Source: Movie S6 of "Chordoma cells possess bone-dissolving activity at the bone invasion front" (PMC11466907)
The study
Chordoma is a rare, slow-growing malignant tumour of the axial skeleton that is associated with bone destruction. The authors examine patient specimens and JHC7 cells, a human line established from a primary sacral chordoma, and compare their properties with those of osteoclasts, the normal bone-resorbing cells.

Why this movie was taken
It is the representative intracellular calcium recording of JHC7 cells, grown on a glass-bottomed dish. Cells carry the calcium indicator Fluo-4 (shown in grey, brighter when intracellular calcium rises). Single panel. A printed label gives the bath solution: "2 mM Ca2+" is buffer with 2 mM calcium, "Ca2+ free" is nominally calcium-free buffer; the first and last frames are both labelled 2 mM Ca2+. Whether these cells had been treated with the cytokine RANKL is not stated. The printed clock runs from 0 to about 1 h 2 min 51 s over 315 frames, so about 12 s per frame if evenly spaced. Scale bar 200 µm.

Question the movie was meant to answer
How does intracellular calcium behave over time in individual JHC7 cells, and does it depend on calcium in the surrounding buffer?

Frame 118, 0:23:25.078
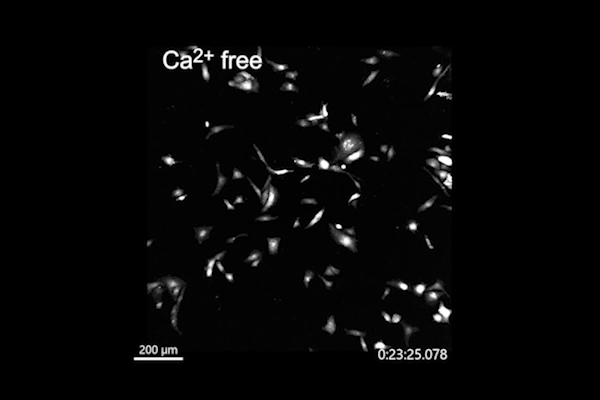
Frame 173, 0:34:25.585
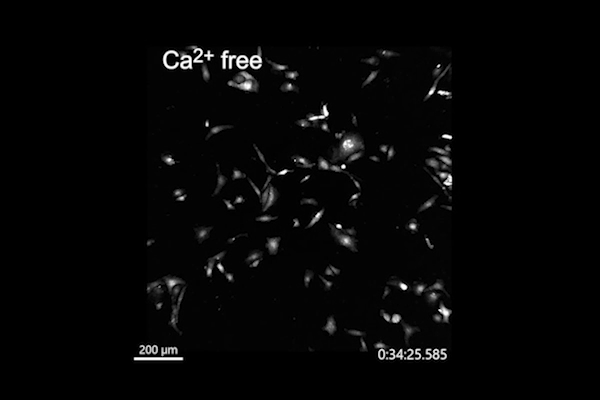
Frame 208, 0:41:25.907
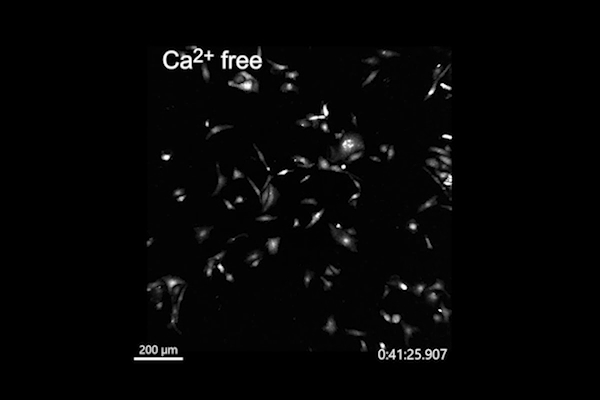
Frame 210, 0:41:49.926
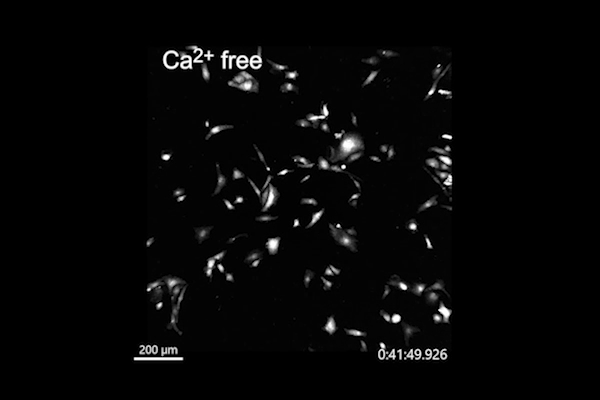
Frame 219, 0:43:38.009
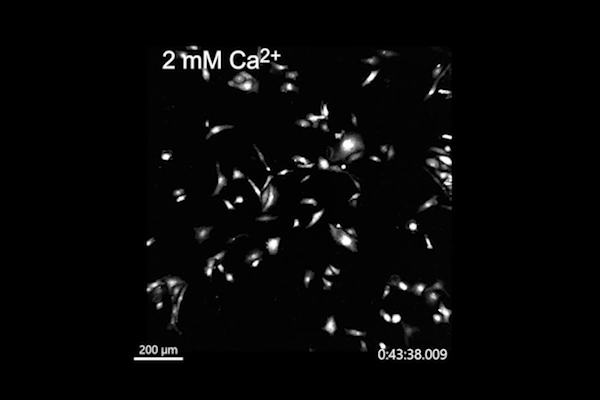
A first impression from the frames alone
A cell with inverted calcium dependence: quiet in 2 mM calcium, spiking without it, and largely spared by the calcium add-back. The notes record that this cell had not spiked in calcium buffer, then fires several times from about 23:00 and once more near 36:20, when almost all others are silent. In frames 210-222, while the adjoining broad cell saturates, the bean-shaped cell stays moderate. This goes beyond recruitment in low calcium, because its stores release without entry and it lacks the plateau seen in its neighbour. It could have low store-operated entry but large stores, receptors activated by ATP from low-calcium hemichannels, or tonic inhibition by a calcium-sensing receptor or calcium-inhibited IP3 receptors in 2 mM calcium. Its independent behaviour also argues that it shares no cytoplasm with the broad cell.

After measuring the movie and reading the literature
Tumour cell pulses calcium only without outside calcium
One chordoma cell was silent for 23 minutes in calcium-containing fluid, fired five calcium pulses when calcium was washed away and fell silent when it came back, but the paper already names, plots and counts this as its Group 2 pattern.

The tests that would settle the cause (channel and receptor blockers, a chelator, repeated calcium cycles) cannot be run on this movie. What can be tested is whether the pattern is there. It is, and it is already in the source paper.

The bean-shaped cell stays flat, at 68-79 grey levels, for 115 frames (about 23 min) until calcium actually falls. It then fires 5 times, at frames 118, 124, 132, 140 and 183, and never again. When calcium returns its mean moves only from 59.4 to 62.9, while the neighbouring broad cell rises from about 126 to 197. The half of the bean farthest from that neighbour gives the same result, so glare hides no large plateau. Drift is at most 0.5 pixel.

Of 92 segmented objects, 5 fire only in the calcium-free period (4 to 7 by threshold). Only the bean and cell 24 do so with several large spikes; the other three have one or two. All five have an add-back ratio of 1.00-1.07. One cell speaks against a clean inversion: cell 68 is silent at first, fires without calcium, then keeps firing when calcium returns, with a ratio of 1.62.

Live cells that were silent at the start rebound less than active cells (median 1.06, n=17, versus 2.09, n=42). I withdraw an earlier claim that rebound tracks lost baseline: that correlation (-0.68) is what shared denominators alone produce (-0.71), and it vanishes without them. Low calcium entry therefore remains a guess.

The source paper sorts JHC7 cells in Movie S6 into four groups; Group 2 oscillates "only in a calcium-free environment". Fig. 3E plots such a cell, near baseline on add-back, and Fig. 3F counts 209 and 283 of them without and with RANKL. Its Discussion says JHC7 cells apparently sense outside calcium as osteoclasts do.

The nearest mechanistic precedent I opened is white adipocytes, where calcium-free medium starts oscillations through connexin-43 hemichannels, ATP and P2Y1 receptors, and returning calcium changes nothing. Here the bean's spikes only tend to coincide with others (fraction 0.065). Calcium sensing and flow from the buffer exchange remain open. The buffer lists no chelator, so release without entry is inferred. The independent traces argue against freely shared calcium with the broad cell, but do not exclude gap junctions.

Verdict: real, about 93% a Group 2 cell; already named, plotted and counted. Interest is low.

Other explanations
1. Chance burst unrelated to the solution (about 5%). For: one cycle, essentially one burst plus one late spike, in a cell picked from 92. Against: onset within about 3 frames of the field's fall, cell 24, and 209 and 283 Group 2 cells in the paper.
2. Brightness overlap hiding earlier spikes or a plateau (under 3%). Against: flat trace while the broad cell oscillated and brightened; same in the far half.
3. Drift or focus (under 2%). Against: drift 0.5 px or less.
4. Calcium sensing or relief of calcium inhibition of IP3 receptors, as mechanism (about 30%). For: silence in 2 mM; the authors' Discussion says JHC7 cells apparently sense extracellular calcium as osteoclasts do. Against: no drug or receptor data here.
5. Flow from the buffer exchange, as mechanism (about 15%). For: firing begins near the exchange and cell 24 fires at frame 209 near the second. Against: the bean does not fire at the second exchange and fires at 183, far from both.
6. Recruitment rather than inversion: the cell starts firing and could have continued, as cell 68 does. Against for the bean: silent for about 100 frames after add-back.
7. Shared cytoplasm with the broad cell: their independent traces argue against freely mixing calcium, but not against gap junctions.

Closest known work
PMC11466907 (source paper, opened in passages): same line, dye and movie; same phenotype named, plotted and counted. Left over: no test of mechanism and no comment on add-back.
PMC8347185 (opened in passages): white adipocytes start calcium oscillations in calcium-free medium (45% at once, 23% after a lag), and restoring 1.2 mM calcium changes nothing; blocked by connexin hemichannel blockers, Cx43 knockdown and a P2Y1 antagonist. Same: response and absent add-back rise. Differs: cell type, chelated versus nominally free medium not compared, mechanism tested there.
PMC11204158 (abstract only): review of calcium control of connexin hemichannels.
PMC4190647 (abstract only): airway muscle oscillations abolished by calcium removal, the opposite.
Left as new: nothing about the phenotype itself.

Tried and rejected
Hidden early spikes: none up to frame 115, while the same method sees the neighbour's oscillations. Hidden plateau: rejected with the far-half mask. Drift, duplicates, label timing: checked. Unique cell: rejected. Rebound tracking baseline loss: withdrawn after a null test. Shared timing with other cells: borderline. Counting every object as a cell: 92 objects include debris; 80 change at all. Synchrony of the field in 2 mM calcium is strong (variance 5.68 versus 0.88 shuffled, p 0.001) but is a different finding. The chordoma calcium search gave only the source paper on that point.

